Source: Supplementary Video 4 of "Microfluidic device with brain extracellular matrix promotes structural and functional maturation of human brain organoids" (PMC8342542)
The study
The authors grow cerebral organoids from human induced pluripotent stem cells in Matrigel, with or without added extracellular matrix from decellularized human brain (BEM), in dishes, well plates or a pump-free microfluidic device on a rocker. They test how matrix and fluid flow affect growth, cell types, tissue organization and electrical function.

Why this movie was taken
It is part of the functional tests. A day-75 organoid grown in BEM in the device was loaded with the dye Fluo-4 AM, which is brighter when intracellular calcium is higher, and filmed by confocal microscopy at room temperature without added neurotransmitter. Single panel, grayscale: brighter means more Fluo-4 signal. The iPSC line is not stated for this movie. The clock at top left starts at 0.0 s; the last frame appears to read 1198.1 s, but the print is small and partly unclear. The methods give 3.725 s per image for calcium imaging, which does not match this clock over 228 frames. Scale bar 100 µm.

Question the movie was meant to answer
With no neurotransmitter added, does intracellular calcium in the organoid's cells stay steady or change over time, and if it changes, in which cells and how?

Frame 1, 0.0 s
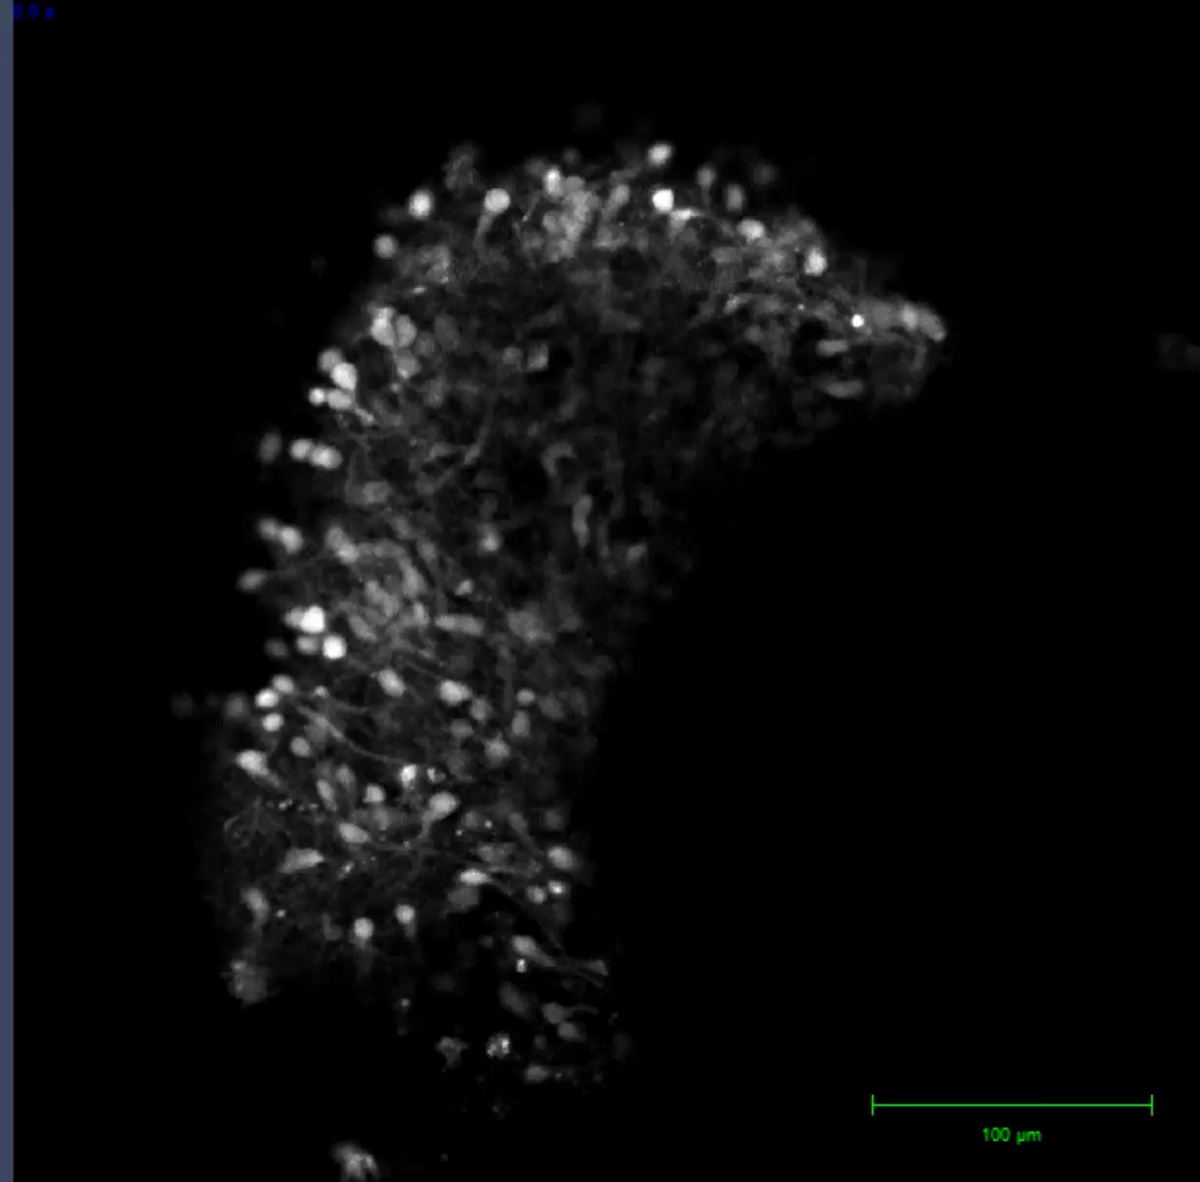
The tissue is a day-75 cerebral organoid, grown from human pluripotent stem cells that by this age have usually produced a mix of neural progenitors, young neurons and some early glia. These cells hold resting cytosolic calcium near 100 nM by pumping it out of the cell or into the endoplasmic reticulum. Calcium rises when depolarization opens voltage-gated channels, when glutamate or GABA (often still depolarizing in immature neurons) acts on receptors, or when IP3 releases the stores, as in progenitors and glia. With no transmitter added, any change here must come from the cells' own excitability, signals they release, or stress.

At the start, the cells have taken up Fluo-4 and cleaved it to its calcium-sensitive form, so cell bodies roughly 8–10 µm across and some of their thin processes are visible. Several cells have a rounded or teardrop soma with one tapering process, a shape that suggests young neurons, though no marker confirms it. The brightest somata cluster along the convex outer edge, while the interior is dim. That gradient may reflect easier dye entry at the surface or the optical plane as much as higher calcium, and a few very bright round cells could be damaged. One frame cannot separate resting level from activity; each cell's change over time will.

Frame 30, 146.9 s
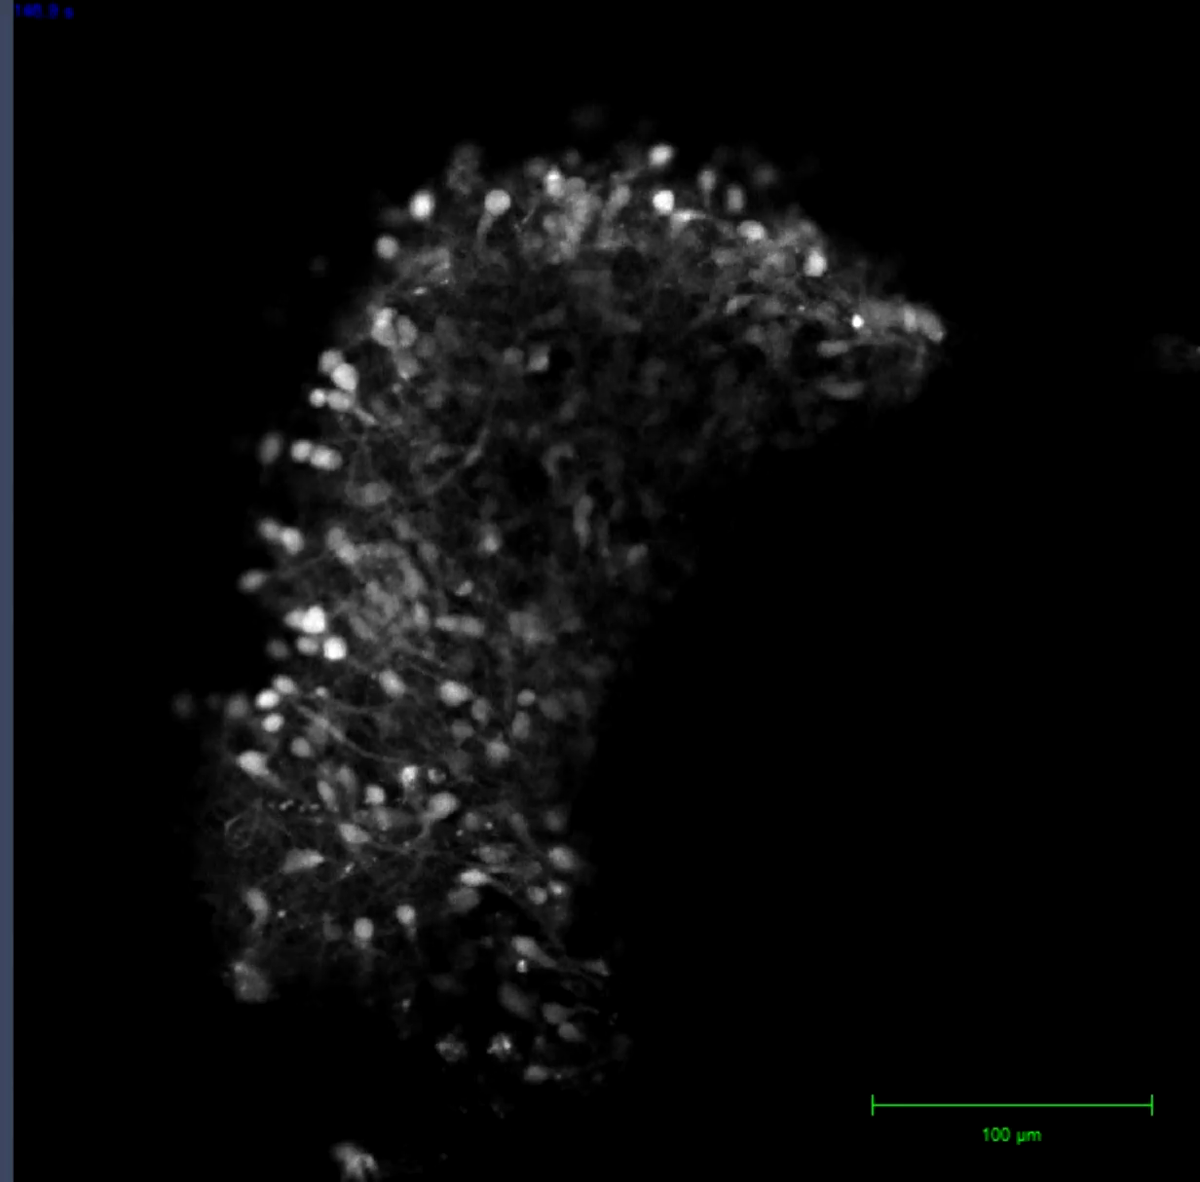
One cell fires a spontaneous calcium transient in these two and a half minutes, while most of the tissue stays near its resting signal. A soma just inside the convex rim brightens by about 20% within two images at 71–76 s, then falls back most of the way over the next 30 s. A thin process running from it into the tissue brightens at the same time, and its neighbours do not. That pattern fits a neuron: depolarization would probably open voltage-gated channels along soma and neurite together, and pumps would then clear the load. At about 5 s per image, what I see is probably the sum of a burst, since single spikes would be over between images.

No wave crosses the tissue and no group brightens together. The brightest rim cells stay bright throughout, so they were not simply caught at the peak of a brief transient. They more likely hold more dye or have chronically raised calcium, and a stressed cell could look the same.

Many rim cells gain a few percent while many interior cells lose about as much. The tissue also shifts slightly, so a change in focus explains this better than calcium moving in so many cells at once. Room temperature may dampen activity.

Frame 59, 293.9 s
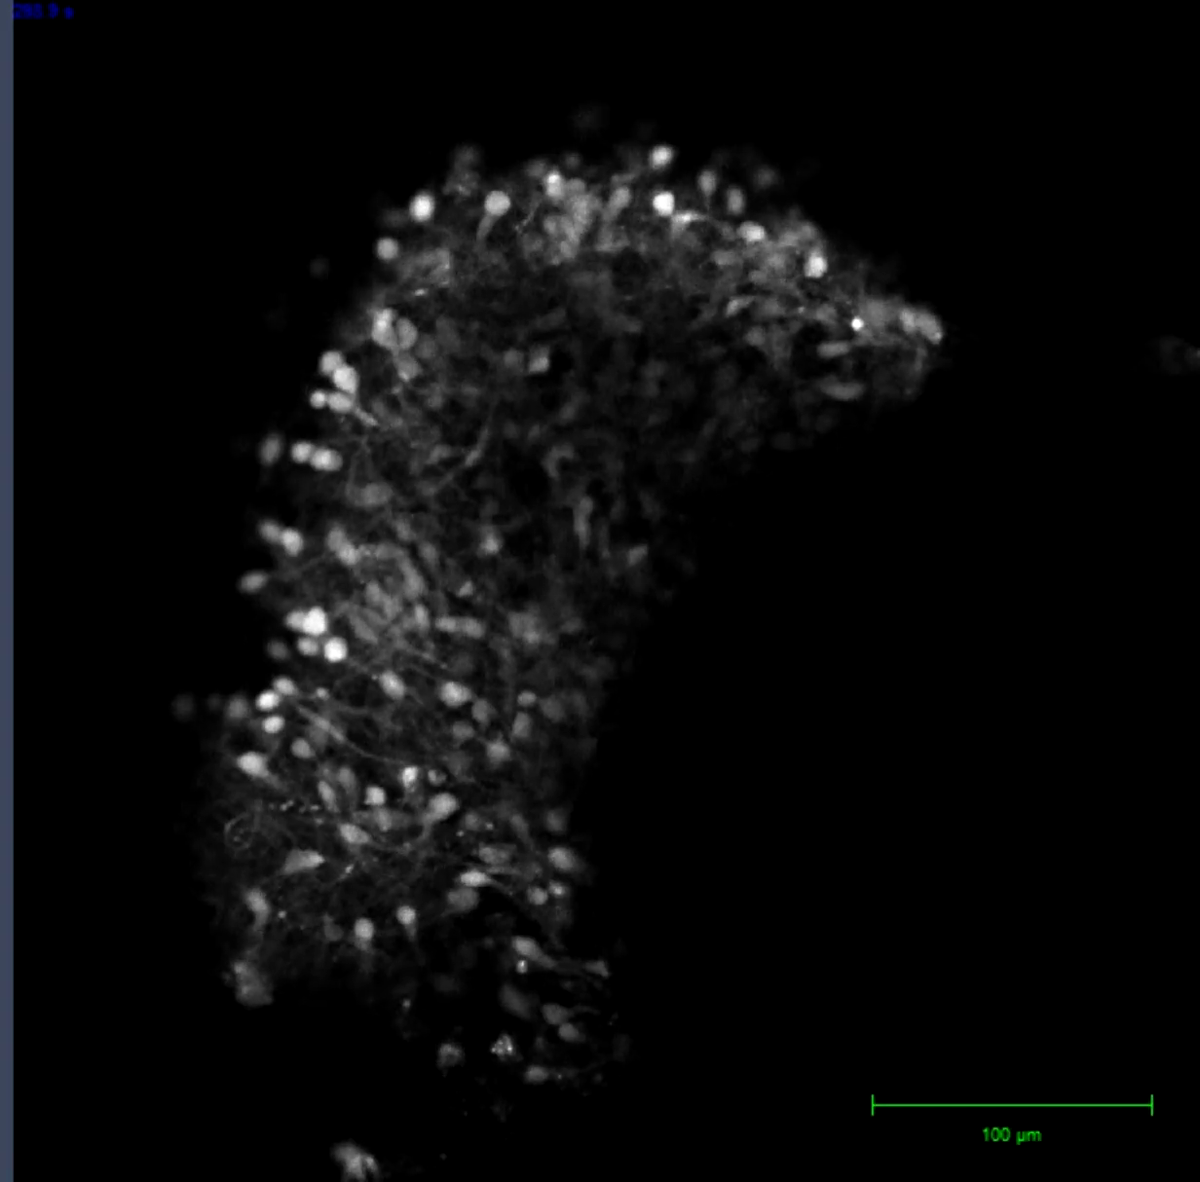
The cells return to quiet as the recording approaches five minutes. The soma that flared earlier stays at its baseline, no other soma shows a clear rise and recovery, and neighbouring cells do not brighten together or in sequence. Slow coordinated signalling across the tissue, such as the store-release waves known in progenitors and astrocytes, is therefore absent or too weak to see here. Brief transients in single cells could still be missed between images.

The brightest rim cells keep their signal and rounded outlines, and about a quarter of the rim somata gain a little. Cleaved Fluo-4 stays inside a cell only while the membrane is intact, so these cells have probably not ruptured during this interval. That argues against acute lysis, but heavy dye loading or a chronic calcium overload remains possible. A patchy body on the upper rim, larger than its neighbours, keeps rearranging its bright parts while its total signal barely changes, so it is reshaping rather than signalling.

In the clustered cells inside the convex edge, individual somata and processes become slightly more distinct. The tissue also shifts a little, so the optical plane is probably cutting these cells differently, rather than their calcium rising.

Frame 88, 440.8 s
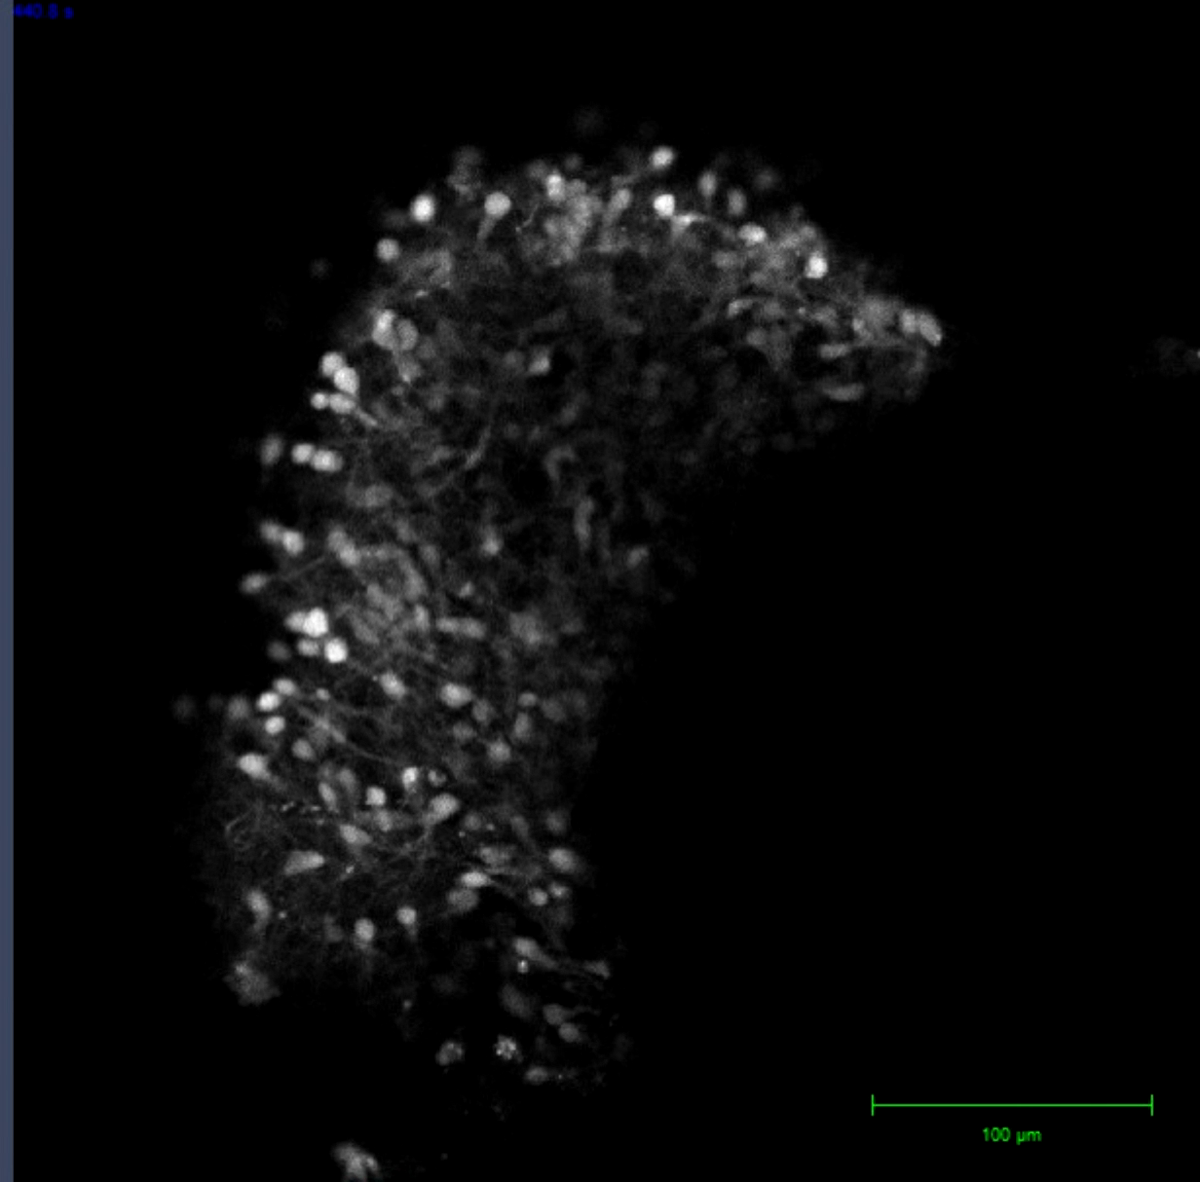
The cells show no clear calcium transient in this interval: no soma flares and recovers, and no group brightens together. What changes is a slow, slight dimming of interior somata and neurites, by about 3% on average, while rim cells stay close to their earlier level. A real fall in calcium across so many different cells at once seems less likely than gradual loss of working Fluo-4, through bleaching or export of the dye, perhaps with a small focus drift.

One compact spot near the tissue's narrow tip behaves differently. It holds its brightness until about 330 s, then fades smoothly and loses roughly 60% of its excess signal by 440.8 s, when a fainter remnant still marks the place, while the somata beside it remain unchanged. At about 4 µm it is smaller than the surrounding cell bodies, so it may be a swollen neurite or a cell fragment. It could be losing its calcium load, leaking dye or moving out of the plane. Its decline alone cannot be called a transient, because it was already bright when filming began and no matching rise was seen.

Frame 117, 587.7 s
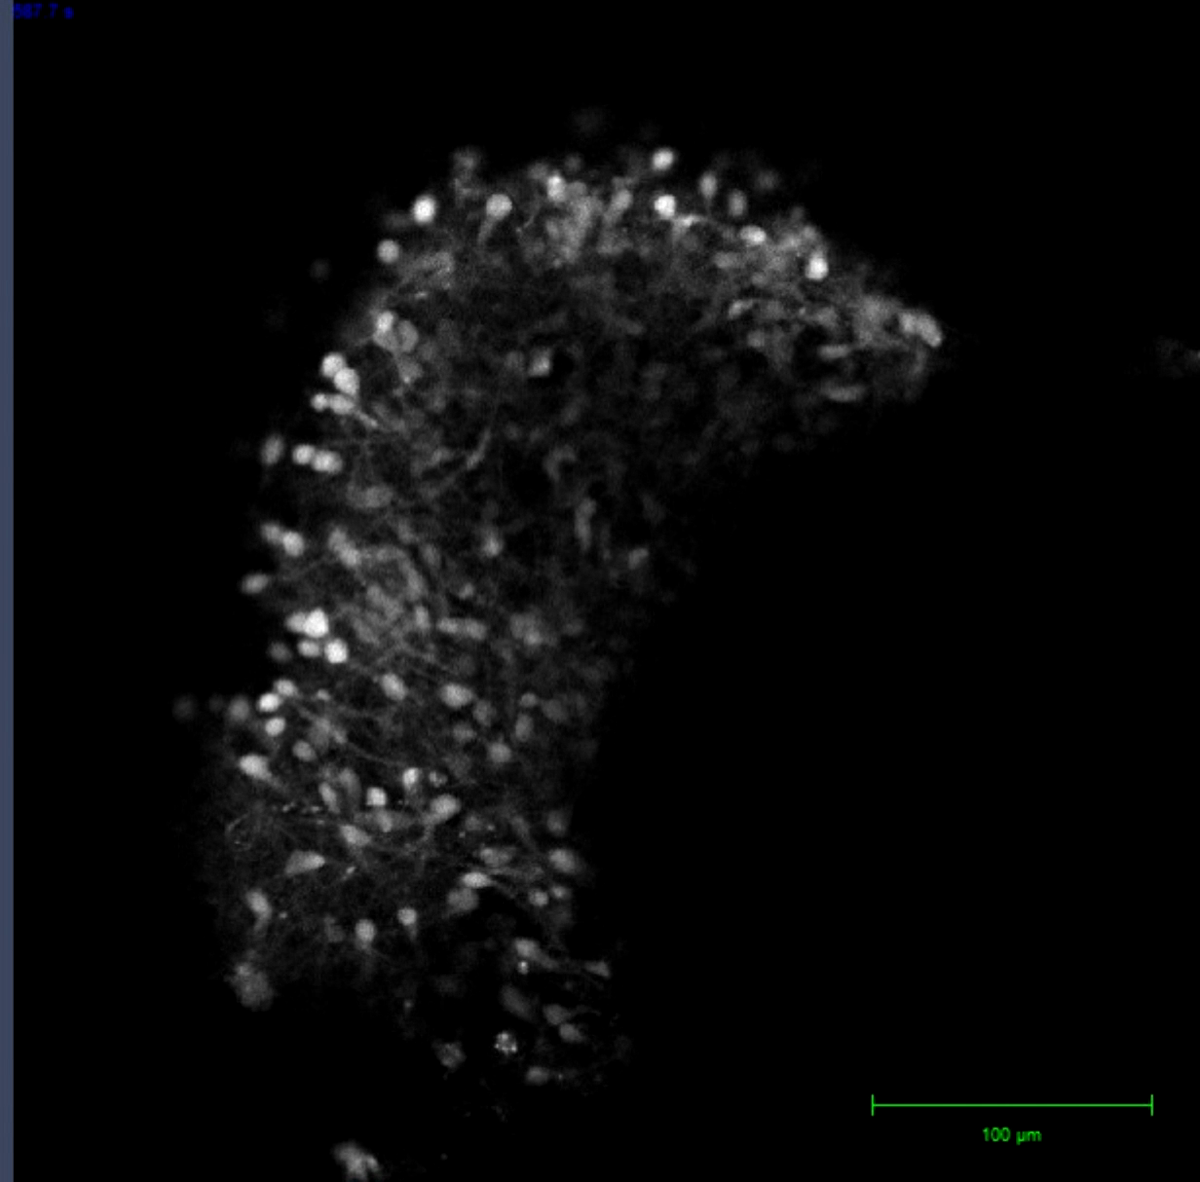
Two places in the tissue signal in this interval, each in isolation. The neuron-like soma just inside the convex rim fires again at 466–471 s, brightening by about a quarter within two images and decaying over the next half minute. Its process lights up with it, and can be followed for about 40 µm into the tissue, so calcium rose through much of the cell. This is some 395 s after its first transient, which suggests slow, irregular activity. At 578–588 s an elongated cell, or a touching pair, a little deeper inside the same rim brightens by up to about 30% and is nearly back at baseline by the end. Neither event spreads to the cells around it.

Most other cells stay level. Interior cells, especially those under the arched end of the tissue, continue to dim slightly, while some rim cells brighten slowly, so a small focus drift probably adds to any dye loss. The compact spot near the narrow tip continues to fade and nearly merges with its surroundings.

Near the narrow lower end, one rounded cell carries its signal in separate bright granules, which rearrange while its neighbours hold position. Fluo-4 AM can become trapped in organelles, and a dying cell can also fragment, so this cell may be unhealthy or have sequestered dye. Its rearrangement is not evidence of a calcium transient.

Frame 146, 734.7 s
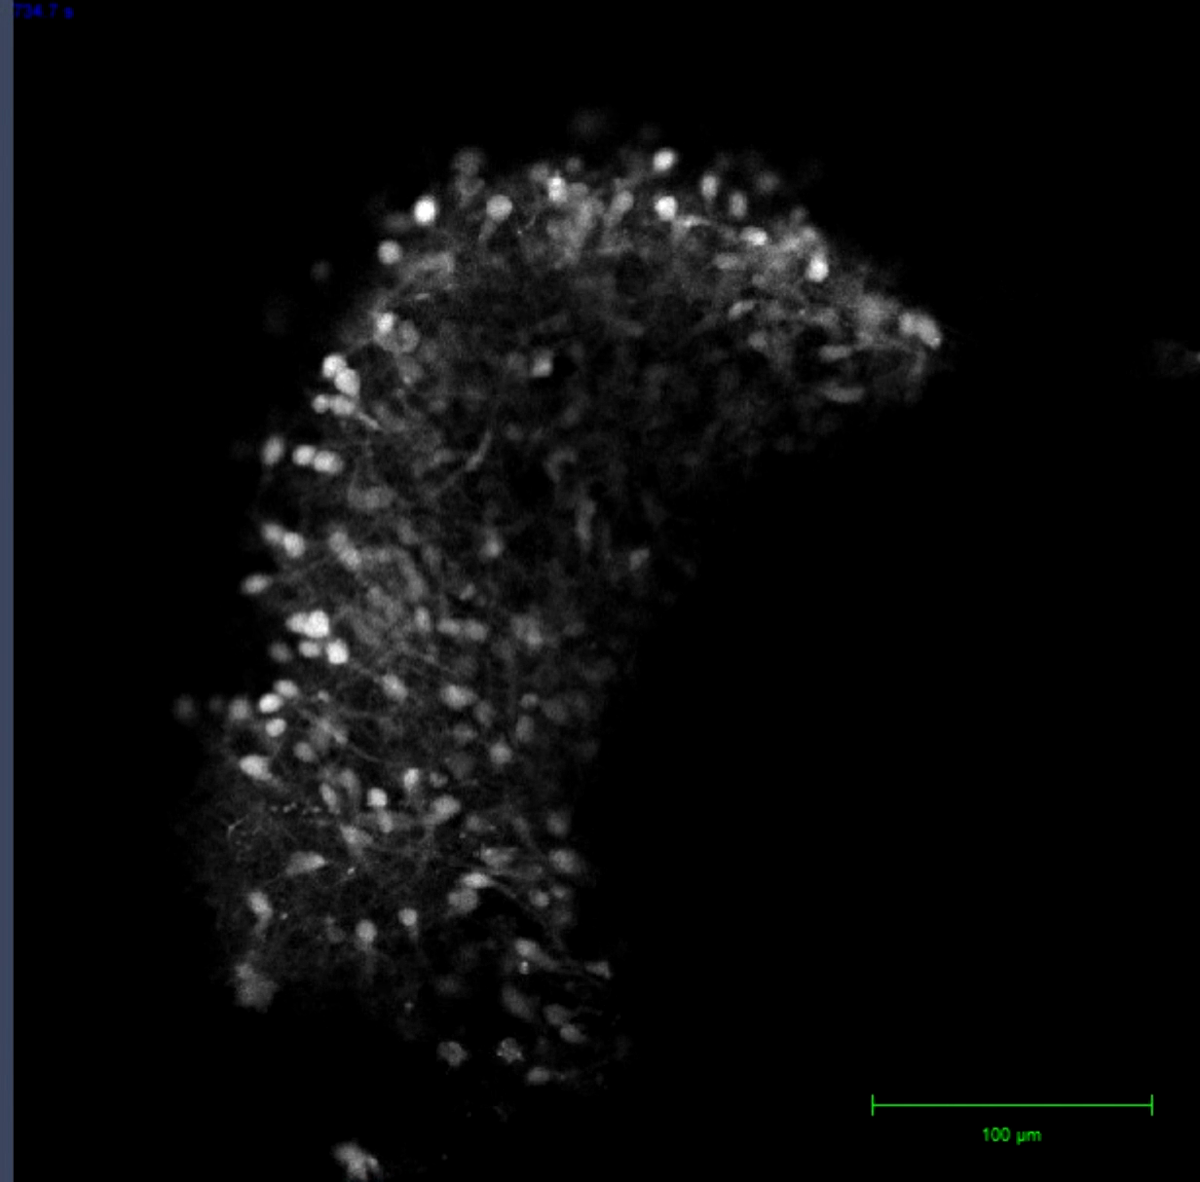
Most cells show no transient in this interval, but one rim cell probably does. A rounded cell in a cluster on the convex rim had begun to brighten by the start, peaks near 608 s about 10% above its earlier level, and settles partway back over the next minute while most cells touching it change less. A rise this slow fits calcium released from stores or a burst of firing equally well. No wave or shared brightening passes between neighbours.

The rim and the interior drift apart. About four in ten rim somata gain more than 5% and a few gain over a quarter, while the interior loses about 2% on average. Dye loss alone cannot brighten cells. The tissue is shifting steadily, so it is more likely that rim cells are coming into focus as interior cells leave it.

The granular cell near the lower end moves about 3 µm while nearby teardrop cells stay put, and its bright granules become fainter and more even as its total signal falls by about a quarter. A second rounded cell beside it becomes a little brighter and more angular. Both could be loosely attached, unhealthy cells turning through the optical plane, or living cells changing shape. The movement makes loss of dye or calcium hard to separate, so this is not clear signalling.

